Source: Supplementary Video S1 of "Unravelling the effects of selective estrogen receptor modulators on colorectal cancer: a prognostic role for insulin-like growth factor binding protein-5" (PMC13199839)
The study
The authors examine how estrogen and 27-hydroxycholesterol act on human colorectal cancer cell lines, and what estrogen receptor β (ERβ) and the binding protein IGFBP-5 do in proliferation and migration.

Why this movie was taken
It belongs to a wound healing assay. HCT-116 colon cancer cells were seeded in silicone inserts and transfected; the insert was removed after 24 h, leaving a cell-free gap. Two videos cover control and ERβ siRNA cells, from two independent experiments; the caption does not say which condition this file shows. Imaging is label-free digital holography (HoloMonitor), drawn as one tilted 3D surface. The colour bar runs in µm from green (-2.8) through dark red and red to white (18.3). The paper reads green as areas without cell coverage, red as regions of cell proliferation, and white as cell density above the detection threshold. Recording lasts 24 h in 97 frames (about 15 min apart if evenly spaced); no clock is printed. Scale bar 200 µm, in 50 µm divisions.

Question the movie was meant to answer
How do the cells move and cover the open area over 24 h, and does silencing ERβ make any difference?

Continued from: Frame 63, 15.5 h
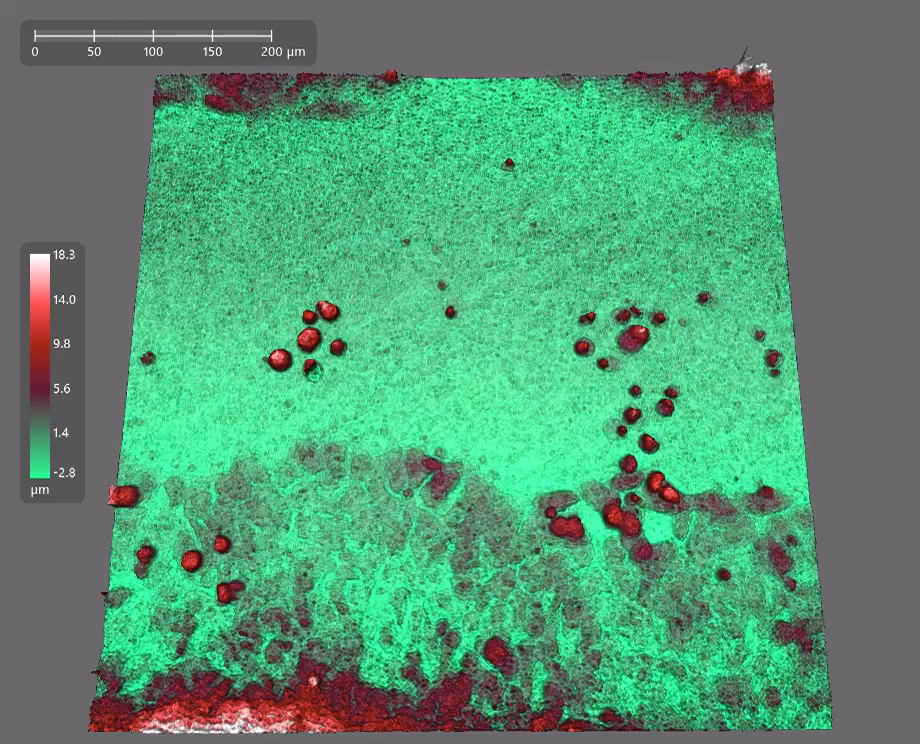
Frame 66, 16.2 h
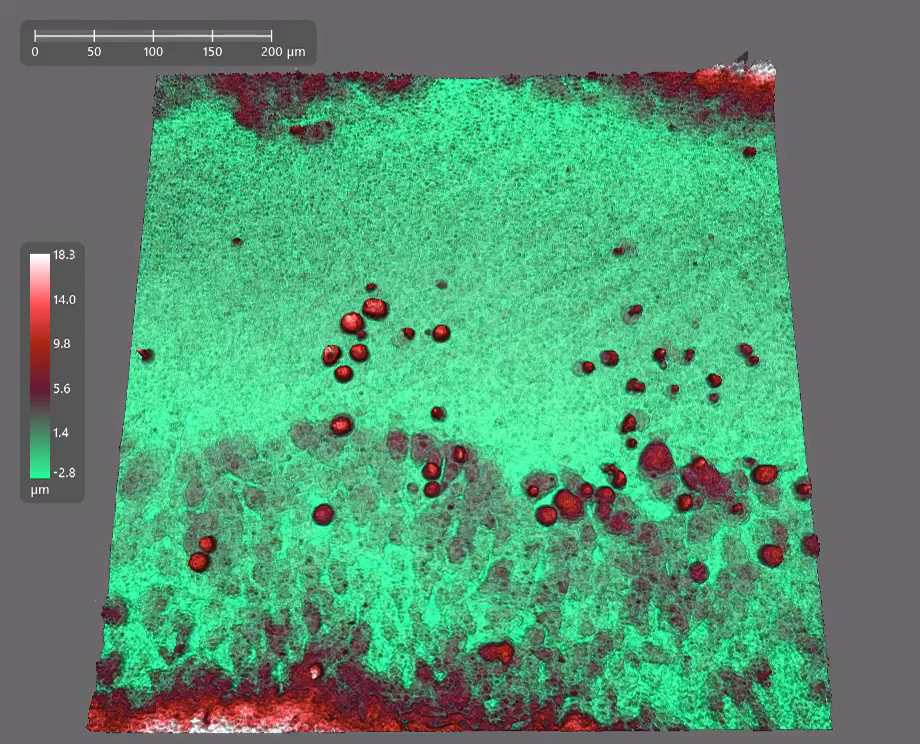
The sheet is dividing as it advances, and a cell in its left-central interior shows the sequence cleanly. The cell is low at 15.5 h, tall and round at 15.8 h, a matched, touching pair on the same spot at 16.0 h, and low again by 16.2 h, as expected for mitotic rounding, cytokinesis and respreading. In the crowded rear, another tall cell becomes a pair at 16.0 h and an elongated body at 16.2 h, but it was raised beforehand and does not flatten, so it is less certain.

Beside the right bay, the two-lobed body from 15.5 h also lowers and lengthens, and the gaps flanking it have mostly closed by 16.2 h. Respreading of those cells and inward-crawling neighbours probably both contribute. The margin pair merges into one broad, rounded body, which weakens it further as a division. The older pair still has not respread.

The front gains roughly 20–25 µm on both sides, mostly by crawling and spreading. Rear gaps flare at 16.0 h and fade again, supporting a phase-background shift. The left far-edge patch extends roughly 25 µm inward with cell-like outlines, strengthening the case for an opposing sheet.

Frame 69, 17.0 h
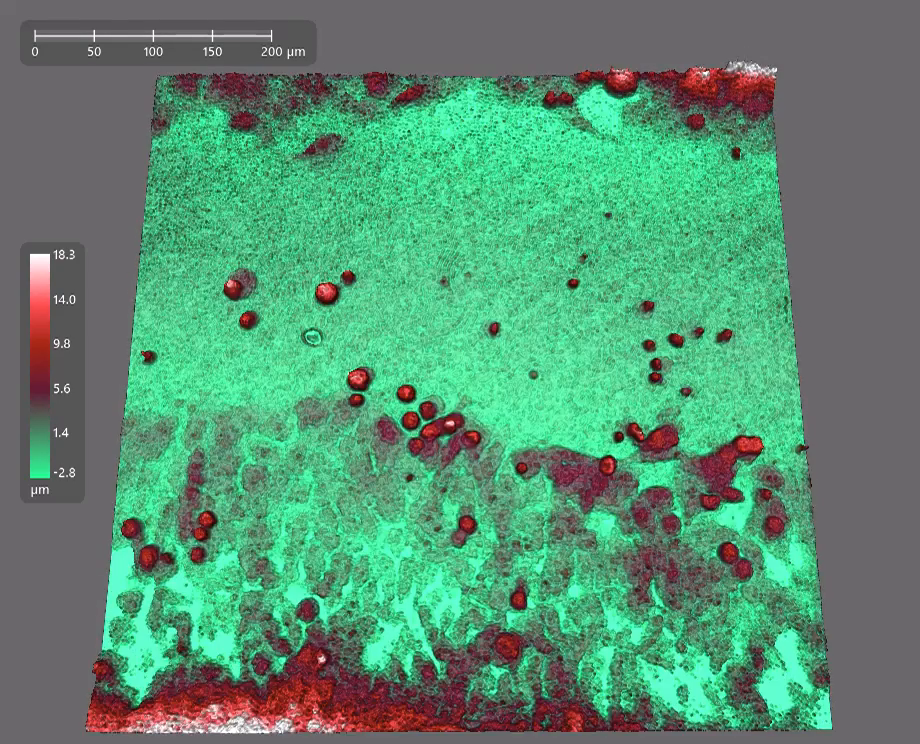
The two cell fronts are probably now converging. The near sheet gains roughly 15–25 µm along much of its front, and the raised patches at the far edge resolve into separate cells, including a spindle-shaped one that lengthens and noses into the gap. That makes an opposing sheet more likely than an edge artefact, though the corner heights remain unreliable.

The near front adds cells as well as moving them: one at the central front is low at 16.2 h, tall and round at 16.5 h, a pair at 16.8 h and low again by 17.0 h, a clear division. Beside the right bay, a crowd of tall, lobed cells at 16.5 h lowers by 16.8 h into a broad, nearly continuous margin, so respreading cells also add to coverage. Loose cells gather at the central front, but I cannot tell whether they attach.

Sharp gaps appear across the rear at 16.8 h and persist, bounded by cell outlines. Their sudden clarity is probably improved phase contrast, so earlier fading hid real gaps that front traction keeps open.

The uncertain rear pair becomes lobed again, then one broad, rounded body, so an ordinary division there is unlikely.

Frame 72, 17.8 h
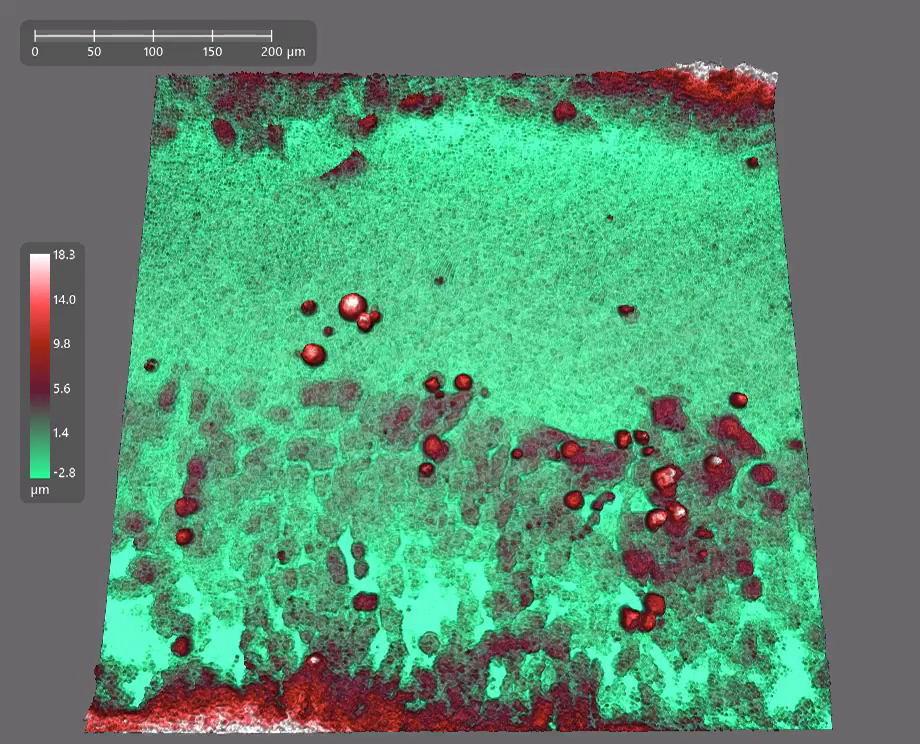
The gap keeps narrowing from both sides, while the near sheet redistributes its cells rather than thickening uniformly. Its front gains roughly 20–25 µm on the left and through the margin cell beside the right bay, and that bay is now largely occupied by tall cells. Just behind the front, a hole of about 30 µm opens by 17.2 h and mostly fills between 17.5 and 17.8 h, probably by neighbours spreading in. In the rear, slits give way to fewer, wider openings, as expected if forward traction still exceeds supply.

A cell in the right rear probably divides: a raised body at 17.2 h becomes a large, tall oval by 17.5 h, then a lobed group at 17.8 h. The third lobe may be its neighbour, since a smaller cell already sat beside it.

Most of the loose cells at the central front have gone, so few attached there. At the far side, the spindle-shaped cell moves roughly 25 µm and becomes wedge-shaped, supporting active crawling by an opposing population.

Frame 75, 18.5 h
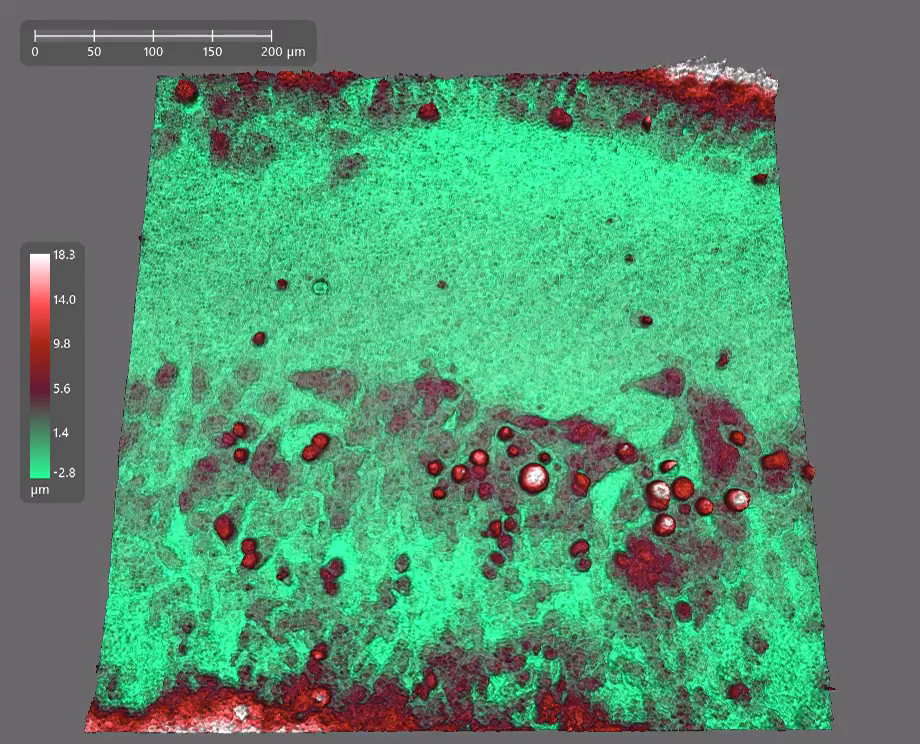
The near sheet keeps pushing in, but leading cells on its right are pulling apart from their neighbours. The margin cell there gains roughly 25 µm. From 18.0 h it changes from a compact block to a wedge with a long, thin process pointing along the front, an asymmetry suggesting active crawling and stretching. Elsewhere the front gains about 10–20 µm. Behind it, the right bay reopens and an elongated hole appears by 18.0 h and persists, so the tall cells I said occupied the bay gave no lasting coverage.

Proliferation goes on behind the left front, where two cells that were low at 18.0 h are tall and round at 18.2 h and matched pairs at 18.5 h. The lobed group in the right rear flattens into a broad patch by 18.0 h, then becomes hard to distinguish, as respreading daughters would. A large, rounded cell and its companions drift from the gap over the sheet, without clear attachment.

The opposing wedge cell shortens and stalls, so its advance is not steady. The rear gaps blur at 18.5 h, probably from another phase-background shift rather than closure.

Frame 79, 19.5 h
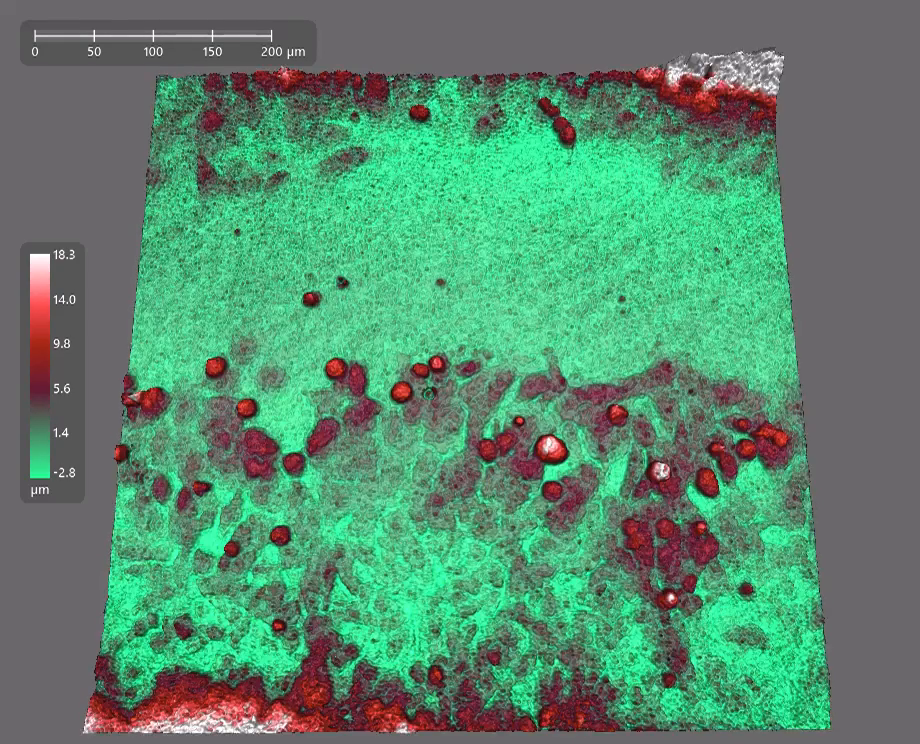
The near sheet is repairing the break in its right front, so the pulling apart I described at 18.5 h was temporary. The margin cell's long process thickens by 19.0 h and meets neighbouring cells across the bay by 19.2 h, enclosing a hole that is mostly filled by 19.5 h. The rejoined cells lie stretched along the front, which suggests tension through new contacts, though a contractile cable cannot be confirmed. This recessed stretch gains about 30 µm; the margin cell itself gains only about 10 µm. Meanwhile, a gap widens behind the left front, bordered by compact, raised cells, so coverage remains a balance of opening and sealing.

The largest rounded cell moves forward steadily, about 25 µm/h, keeping pace with the sheet. It is therefore probably attached to it, contrary to my last note.

Far-side cells on the left also extend roughly 20–30 µm inward, supporting an opposing sheet. A rounded far-side cell becomes a pair by 19.2 h; division or a loose doublet could explain it.

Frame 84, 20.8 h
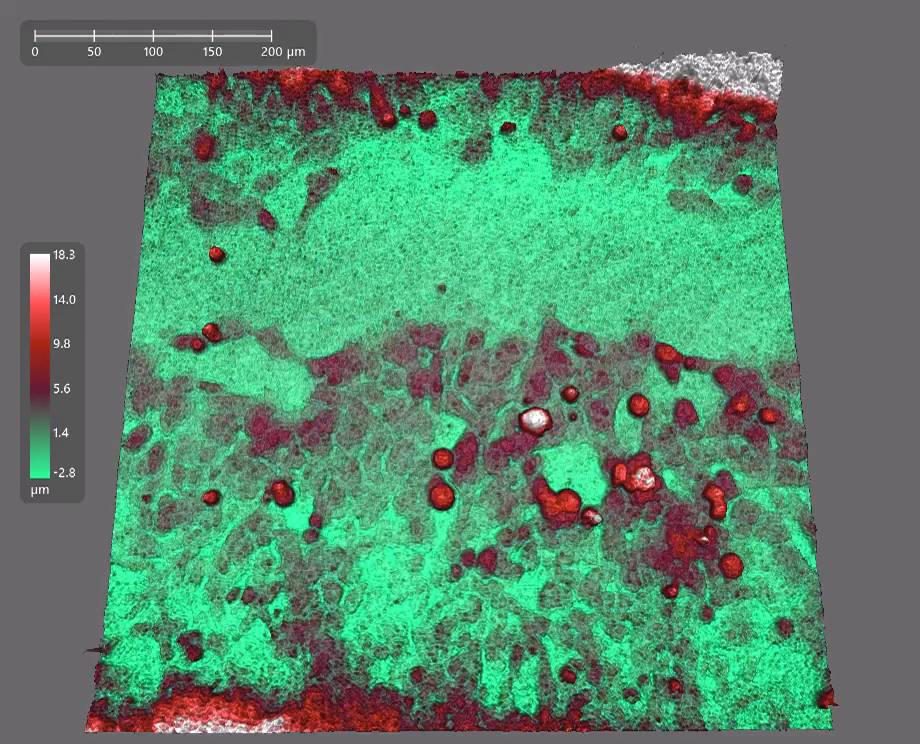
The two sheets keep converging, but traction in the near one is opening larger holes than before. Its front gains roughly 25–35 µm, about 20–30 µm/h, yet the gap behind the left front grows into an opening about 100 µm long by 20.8 h, roofed by a thin strip of low cells. These leaders are probably outpacing the raised cells behind, which creep forward more slowly.

A second hole is already about 30 µm wide beside the largest rounded cell at 20.0 h and reaches roughly 50 µm by 20.5 h. A broad patch at its rear edge becomes compact and tall from 20.2 to 20.5 h, which suggests weak junctions gave way and the freed cells recoiled. The largest cell keeps moving with the sheet, as expected if attached.

Across the gap, cells on the left extend about 25–30 µm, one sending a long process toward the gap, and cell outlines now span much of that side. An opposing sheet is well supported. The far-side pair moves apart at 19.5 h and is low and faint by 19.8 h. Daughters respreading would look like this, so division remains possible, although a drifting doublet cannot be excluded.

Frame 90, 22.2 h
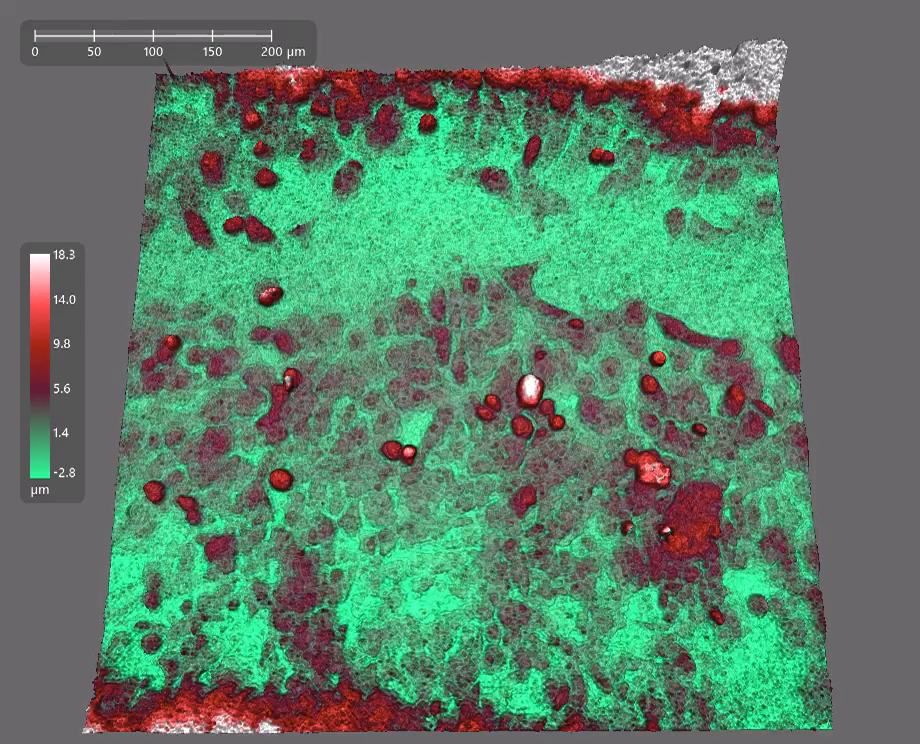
The near sheet is sealing both large holes while its front keeps moving, so the failures I described at 20.8 h were local and reversible. Beside the largest rounded cell, the compact, tall patch broadens and lowers from 21.0 h as its hole shrinks, and the hole is gone by 21.5 h: the recoiled cells have probably respread. The left hole fills from 21.2 to 21.8 h with broad, low cells, probably crawling in from its borders.

The front gains roughly 25–30 µm on the left and 40–50 µm in the middle, where a pointed cell becomes fan-shaped with a tail along the margin by 22.2 h, as expected of a crawling leader. Division still adds cells behind it: near the left hole, a low cell is tall and round at 21.5 h, a pair at 21.8 h and low again by 22.0 h. Far-side cells also advance, narrowing the central gap to well under 100 µm.

The largest rounded cell elongates from 21.5 h but does not cleave, making ordinary mitosis unlikely after several hours. The right rear resolves into a smooth raised block, either piled cells or a phase error.

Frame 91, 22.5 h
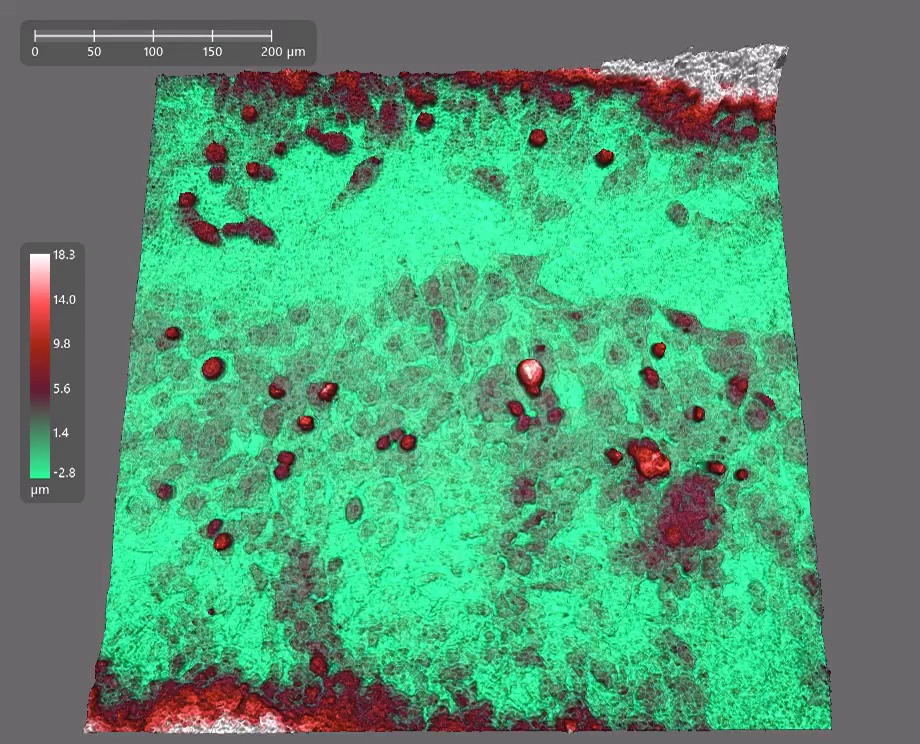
The near sheet changes little, its front gaining only about 5–10 µm through the middle, so this is slow spreading rather than another surge. A hole of roughly 20 by 40 µm widens from a smaller slit beside the largest rounded cell, so weak junctions there may be giving way again. That cell moves forward about 10 µm and gains a small rear knob; a bleb or touching neighbour is likelier than cleavage, since the two parts are very unequal.

Across the gap, an oval cell becomes a spindle: its body shifts sideways while a long process tapers toward the gap. This shows an attached, motile cell, but the process could be either a probing protrusion or a trailing tail.

Cells look lower almost everywhere at once, so the phase background probably shifted rather than the sheet thinning. The right-rear block drops and looks ragged with the rest, so that change says nothing about it. Raised, cell-sized outlines have occupied the place since about 18.2 h, which favours piled cells over a phase error.

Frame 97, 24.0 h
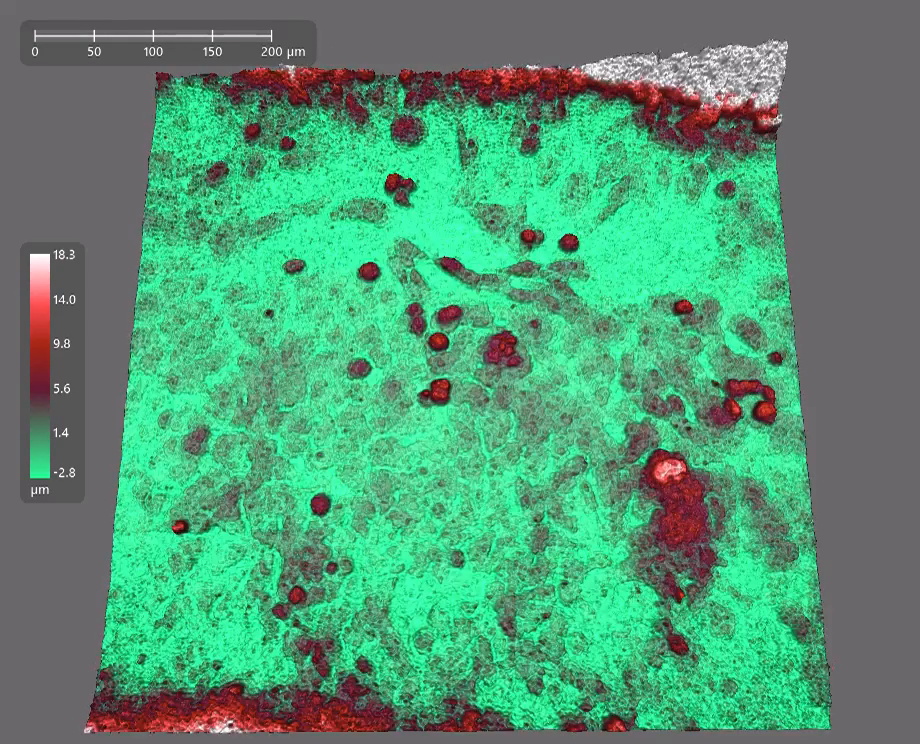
The two populations nearly meet at the end, but closure is incomplete: clear bare substrate remains, widest on the right. The near sheet gains roughly 40 µm on the left and far less at its middle tip and on the right.

Division helps reshape the middle margin. Three cells there, low at 22.8 h, are tall and round at 23.0 h; at least two are matched pairs by 23.2 h and elongated and lower by 23.5 h. Openings appear around them as they round, and a larger hole then grows while neighbours stretch into spindles and strands. Mitotic rounding and leader traction probably both loosen these weak junctions. Across the gap, a long process reaches a neighbouring spindle cell by 23.8 h, forming a thin chain, and more far-side cells crowd inward.

The largest rounded cell extends its knob until 23.0 h, becomes abruptly lobed at 23.2 h, then lowers into a granular cluster by 24.0 h. Apoptotic fragmentation, abnormal division after prolonged mitosis, or an aggregate breaking up could all look like this.

Overall, crawling and spreading drive most coverage, with frequent division and repeated tearing and resealing. Without a labelled comparison, ERβ's effect cannot be judged.

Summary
HCT-116 cells close the gap mainly by crawling and spreading while holding loosely to one another. During the first 3.5 h, most visible cells are small, rounded and moved faster than they could crawl, so they are probably unattached cells carried by the medium. A cohesive sheet enters from the near side after about 3 h and advances at an average of roughly 17 µm/h (8.5–24 h). Its leading cells are broad and low, while its rear starts out crowded.

From 10 h, gaps open behind the front, probably because leader traction exceeds junction strength or cell supply. Many reseal within an hour or two as neighbours spread in (12.0–13.8 h, 20.8–22.2 h). Division is frequent, in the front rows as well as behind: about twenty cells can be followed from low to tall and round, then to a matched pair, usually flattening again within about 45 min (clearest at 9.0, 11.5, 13.2, 15.8 and 23.0 h), and more were probably missed at this frame interval. Division supplies cells, but the front moves too fast to depend on it alone. Cells of an opposing population enter at the far edge by about 13 h and become convincing by 17–20.8 h. By 24 h thin, elongated cells nearly bridge the two sides, leaving bare substrate, especially on the right.

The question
The movie answers this partly. It shows how the cells cover the gap: a sheet advances from the near side (8.5, 15.5 and 18.5 h), a second population enters from the far side (13.8, 18.5 and 24.0 h), cells divide in both the front and the rear, and holes open and close behind the fronts. Coverage is extensive but incomplete at 24 h. Height alone cannot measure proliferation, because floating, piled and mitotic cells all read as tall, and thin spread cells can be nearly indistinguishable from bare substrate.

It does not answer whether silencing ERβ matters. The condition is unstated and nothing here reports knockdown. The companion recordings do not settle it: the other Video S1 file looks closed by about 15 h, and the two Video S2 files by about 15 h and 22–23 h. Files under one label thus differ about as much as files under different labels, and their fields start with the margins in different places. Labelled, matched replicates and blinded measurements are needed. In other work, reintroducing ERβ into colon cancer lines is antiproliferative (PMC8042384), while in lung cancer cells 27-hydroxycholesterol promotes growth through ERβ (PMC6116707), so the expected direction is not obvious.

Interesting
First, the sheet repeatedly tears and reseals. Weak junctions under leader traction could explain this, and mitotic rounding probably helps, since openings appear around cells as they round at 23.0 h; in a fly epithelium, cells lower E-cadherin as they round (PMC7132200). The holes are convincing, but the cause is only probable. Traction microscopy with labelled E-cadherin and myosin inhibition would test it, and comparing hole and division frequency might reveal an ERβ effect that front position misses.

Second, loose cells travel in coherent groups, crossing the gap around 8.5–10 h. Passive transport is likely, convection less certain. They may be casualties of transfection or viable cells able to reseed the gap. Tracer beads, a viability dye and replating would distinguish these, and washing would show how much they distort coverage.

Third, the largest rounded cell moves with the sheet for hours, then becomes abruptly lobed at 23.2 h and a granular cluster by 24.0 h. Death, abnormal division after a prolonged mitosis, or a loose aggregate breaking up all fit, so confidence in any one is low. A histone reporter with a caspase-3/7 dye would distinguish them.

